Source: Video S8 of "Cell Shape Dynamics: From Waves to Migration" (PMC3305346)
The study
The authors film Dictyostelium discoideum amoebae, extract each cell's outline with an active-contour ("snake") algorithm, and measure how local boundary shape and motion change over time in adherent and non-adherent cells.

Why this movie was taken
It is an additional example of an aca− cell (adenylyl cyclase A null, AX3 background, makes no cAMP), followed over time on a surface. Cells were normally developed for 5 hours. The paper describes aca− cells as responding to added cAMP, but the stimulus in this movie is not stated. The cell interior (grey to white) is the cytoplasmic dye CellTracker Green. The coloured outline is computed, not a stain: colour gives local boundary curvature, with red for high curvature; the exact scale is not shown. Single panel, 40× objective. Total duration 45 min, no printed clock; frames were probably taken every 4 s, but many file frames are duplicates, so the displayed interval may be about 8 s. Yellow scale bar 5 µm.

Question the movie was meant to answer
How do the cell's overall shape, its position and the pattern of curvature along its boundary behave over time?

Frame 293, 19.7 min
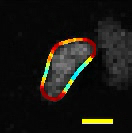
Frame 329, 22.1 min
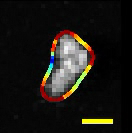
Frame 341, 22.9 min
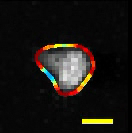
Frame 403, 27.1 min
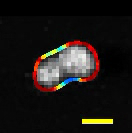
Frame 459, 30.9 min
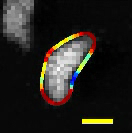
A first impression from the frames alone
Concavities form beside each new lobe and travel rearward along the cell at about crawling speed, like shape waves nearly fixed over the surface. Seen: concavities arise next to a new lobe, move about 4-6 µm tailward within about 1-1.5 min (18.5-19.7, 35.5-37.0, 40.8-41.8 min), and fade near the tail. From 36.0 to 36.9 min one moved about as far as a neighbour did. Field edges and neighbour drift put crawling at roughly 4 µm/min, similar to the concavity speed along the cell. Inference: protrusion start sites may stay nearly stationary on the surface while the cell passes them, so bends would be carried from front to rear. A true cortical wave running rearward at a similar speed is the alternative. An exception flattened in place (27.1-28.7 min).

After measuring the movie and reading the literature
Side dents slide tailward on a crawling amoeba
Some dents on the flanks of one crawling amoeba slide from front to tail at a few micrometres per minute; whether they stay fixed on the surface could not be settled in this movie, but the source paper plots these waves for this cell and shows in other cells that they are surface-fixed.

First, what could not be shown. The reader's idea needs the dents' position on the surface, and this crop follows the cell. Background registration failed. Using neighbours as landmarks, two of four events agreed (32.7-34.1 and 36.0-37.05 min) and two did not (18.9-19.9 and 30.6-31.7 min), because neighbours crawl. The cell's own crawling speed was not measured reliably, so 'about crawling speed' is not confirmed by me.

What is seen: in this one cell, dents do travel. I measured curvature from the outline in every kept frame. Concave boundary is almost absent while the cell is round and appears with polarization near 14 min, forming oblique bands in the kymograph. Ten of 35 linked dents moved more than 2 µm, against 1.4 on average and 3 at most in shuffled frames, with a median speed of 3.7 µm/min; all eight that moved more than 2.5 µm went to the rear (polarity). Twenty-five tracks did not travel that far, and the 40.8-41.8 min case was seen only by eye. 'Beside each new lobe' is therefore wider than the evidence.

Elsewhere, both wild-type surface movies repeat the travel above shuffled controls: 44 of 50 and 63 of 92 tracks. The phase-contrast aca- movie gives 10 of 32, barely above its highest shuffled count of 9, and none in its first six minutes. My tracking of the cliff and non-adherent movies was inconclusive.

The source paper already has all of this. It states that side bumps move rearward relative to the cell while staying fixed on the surface, at 10.9 µm/min over 26 cells, comparable with migration, and shows it by position and footprint in other cells. Fig S2 plots this very movie with the same streaks, Fig S1 plots video S3, and Fig 5 ties the start of the waves to protrusions. Without surface contact the waves run at about 36 µm/min, and non-adherent myosin II nulls lack them. So the reader's two alternatives combine: an active wave begins at the front and stalls on contact, and the cell then passes it. Van Haastert (PMC3212573) described stationary side bumps in walking cells a year earlier.

The observation is real but narrower than written. The explanation is likely, mainly on the authors' evidence from other cells, and its cause is untested in this movie. Nothing here is new.

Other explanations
1) Active cortical wave running rearward on the flanks. For: free waves in non-adherent and cliff cells, absent in non-adherent myoII nulls; 2 of 4 neighbour comparisons do not show fixation. Against: free waves run at 29-36 µm/min, against 3.7 here. About 17%.
2) Outline or linking artefact. For: coarse pixels; 25 of 35 tracks do not travel. Against: whole-cell bends move in direct views; shuffled and round-phase controls are low. About 3%.
3) Dents pressed in by neighbours. For: close neighbours at 32-34 min. Against: clear gap at 18.5 and 36 min. About 5%.

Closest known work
PMC3305346 (source, opened): same phenomenon, same movie, same explanation, plus non-adherent and cliff controls; only a speed for this single cell is not given. PMC3212573 (Van Haastert 2011, opened): pseudopods become side bumps stationary on the substrate and reach the rear in about 1 min; in tail-attached cells they move rearward at about 13 µm/min. It describes bumps, not dents, and other strains. PMC12148041 (abstract only): rearward actomyosin waves in swimming fly fat body cells. What is left as new: nothing.

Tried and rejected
Background-speck registration: biased to zero shift, peaks only 2.3-3.9 SD. Field edge: visible about 21.4-28.3 min and at the end, outside the clear events. Neighbours as landmarks: 2 of 4 events agree, 2 disagree. Cliff movie S6: first linker had 35 of 95 usable frames and 1 mover of 3, at 0.7 µm/min; re-segmented dents shift cliffward roughly 30-40 µm/min but while the cell retracts, so confounded. Non-adherent S5: noisy kymographs, no speed obtained. S7 overlaps its shuffled maximum.

